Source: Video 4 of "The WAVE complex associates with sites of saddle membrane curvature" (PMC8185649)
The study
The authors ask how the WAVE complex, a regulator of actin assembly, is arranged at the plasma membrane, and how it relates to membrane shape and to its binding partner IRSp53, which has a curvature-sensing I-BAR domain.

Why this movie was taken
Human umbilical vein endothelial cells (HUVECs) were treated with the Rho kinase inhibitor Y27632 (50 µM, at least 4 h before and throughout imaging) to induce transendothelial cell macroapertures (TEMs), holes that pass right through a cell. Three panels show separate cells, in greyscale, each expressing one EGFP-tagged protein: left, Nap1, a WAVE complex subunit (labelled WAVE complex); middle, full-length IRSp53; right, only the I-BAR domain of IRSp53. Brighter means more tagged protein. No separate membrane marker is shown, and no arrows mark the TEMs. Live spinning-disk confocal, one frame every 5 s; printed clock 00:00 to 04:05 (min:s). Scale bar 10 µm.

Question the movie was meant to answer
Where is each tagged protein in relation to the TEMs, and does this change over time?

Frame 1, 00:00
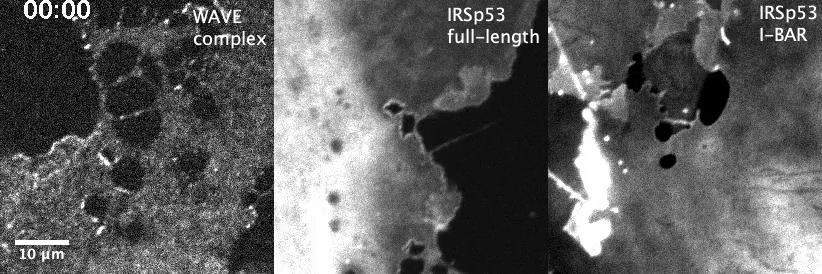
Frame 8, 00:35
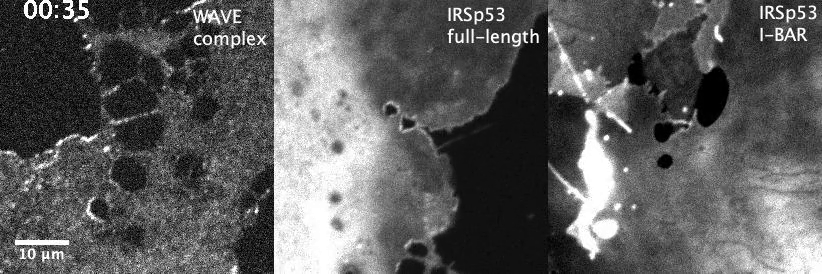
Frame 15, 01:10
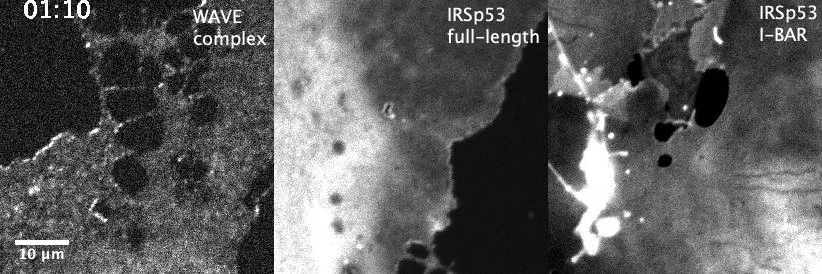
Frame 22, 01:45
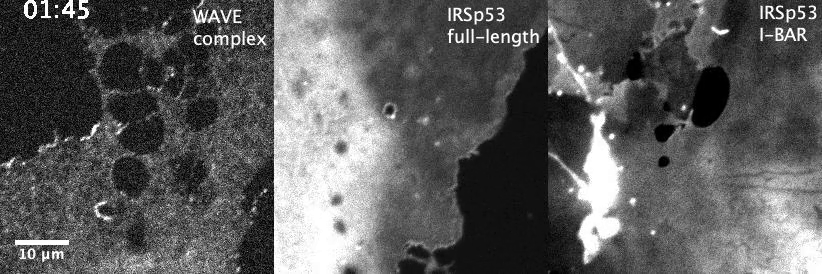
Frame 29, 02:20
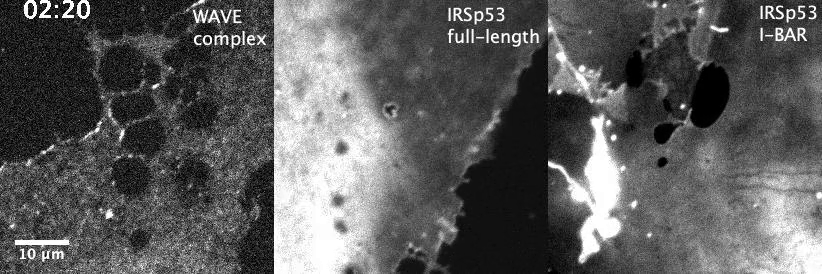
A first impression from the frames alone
WAVE polarises to one side of a hole and that side alone does the closing. Frames: scattered Nap1 patches become an arc, then two bars in a V, then a C with its mouth on the bare side. The Nap1 side advances while the bare side barely moves, and the last spot lies near the far side. The patches break and rejoin while overall polarity persists. Inference: a local lamellipodium-like process with self-organised polarity, rather than a uniform ring. What chooses the active side is unexplained; this cell's free edge or a membrane height difference could matter.

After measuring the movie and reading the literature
Two holes in one cell close one-sidedly
In one drug-treated blood-vessel cell, the two holes seen to close fully were closed from the side carrying the actin-promoting WAVE complex while the opposite side hardly moved, and the paper already plots the link between WAVE and edge speed for what looks like one of these same holes.

Two holes in one Nap1-EGFP endothelial cell close fully during this movie, and both (2 of 2) close from a one-sided WAVE bar. In the reader's hole Nap1 goes from patches to an arc, two bars, a C and a spot. Over 110 s its left rim crosses 2.7 µm of gap, while the right rim shifts about 0.8 µm outward, of which about 0.25 µm is drift. Rim rich in Nap1 moves in at about 1.0 µm/min against 0.16 elsewhere and supplies nearly nine tenths of net closure. The polarity hardly turns even as patches split and rejoin. In the second hole the bar travels 1.4 µm in 20 s while the far rim moves 0.3 µm.

Several results limit this. A third hole lost half its area with no bright Nap1 bar. Holes that stayed open can have equally lopsided Nap1, and no neighbour shows the Nap1-speed link. Turning the Nap1 profile by 10-20 degrees fits as well as the true position, because a hole with fixed polarity is close to a single observation. Fig 5B shows a TEM with Nap1 nearly all round. One-sided closure is therefore a real mode, but not a rule.

The bare side is also a dim, perhaps thin sheet; local normalisation leaves 2.5-fold enrichment on the active side and 1.3-fold on the other. The natural reading is a local lamellipodium crossing the gap, as lamellipodia-like TEM closure is published. That actin pushes, and that WAVE leads rather than follows, is untested here: the movie has no actin or Rac marker, perturbation or height data. Self-organised polarity is likewise untested. The nearest free edge does not explain the side, because the second hole closes towards that edge, not away from it.

The main point is already in the paper. Its text links more WAVE to faster TEM edges, and Fig S3B plots this for a hole matching ours in shape, neighbours, 55 s pattern, area and closure time; Fig 5D shows it again at 15, 90 and 135 s. What I did not find stated is that one side does nearly all the work throughout and that the bare rim fails to advance: a modest addition from two holes in one cell.

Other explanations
1) Whole-hole drift: neighbours moved about 2 px in x against 14 px for the near rim; rho is 0.43 with or without correction. <5%. 
2) Bare side looks bare because the sheet there is thin and Nap1-dim (about 0.5 of cell level right of the target): local normalisation leaves 2.5 against 1.3, so not the whole story. Membrane dye is present beyond the mask in Fig 5D/S3B, so the dim zone is not open hole. As a contributor or as the cue that sets the side: 30%, untested (no height data). 
3) WAVE gathers where the rim flattens rather than driving it (authors' Fig S3C view): not excluded, 40%, compatible with the best reading. 
4) Active side faces the nearest free edge: the second hole's bar lies on its lower left and closes up towards the free edge, against the rule. 10%; n=2. 
5) Purse-string contraction: ROCK is inhibited and one side does the moving; PMC5490010 also argues against it. <5%. 
6) H2 might be a shrinking hole closing by a WAVE-poor route, or a pit/out-of-plane dip; its centre is at outside-cell level, so I cannot dismiss it as a counterexample.

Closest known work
PMC8185649 (source, opened by passages): nearest. Same hole by appearance and the same local WAVE-speed correlation; left over is that one side does nearly all the closing throughout and the bare rim does not advance, in 2 holes. PMC5490010 (opened, passages): TEM closure by lamellipodia-like extensions, not purse-string; no WAVE or one-sidedness in passages read. PMC10959525 (opened, passages): TEMs open where cell height is minimal, actin ring before closure; no side-of-closure analysis in passages read. Maddugoda 2011 known only through citations; not opened, and searches did not return it.

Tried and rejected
Correction to my first version: I had called all six neighbours non-closing; H2 in fact shrank by half without a bright bar. Neighbour rho: -0.24 to 0.06 in all six, with one-sided indices of 0.28-0.77, so lopsided Nap1 does not predict closing. Threshold segmentation merged the target with the dim zone; replaced by ray-cast rims at several thresholds. The rim tracker failed on the second hole (radius 0); replaced by axis kymographs. IRSp53 holes look rimmed all round but their polarity index (0.32-0.52) does not differ from the target's 0.43, on a steep background; no contrast is claimed. A nearest-free-edge rule failed in the second hole.

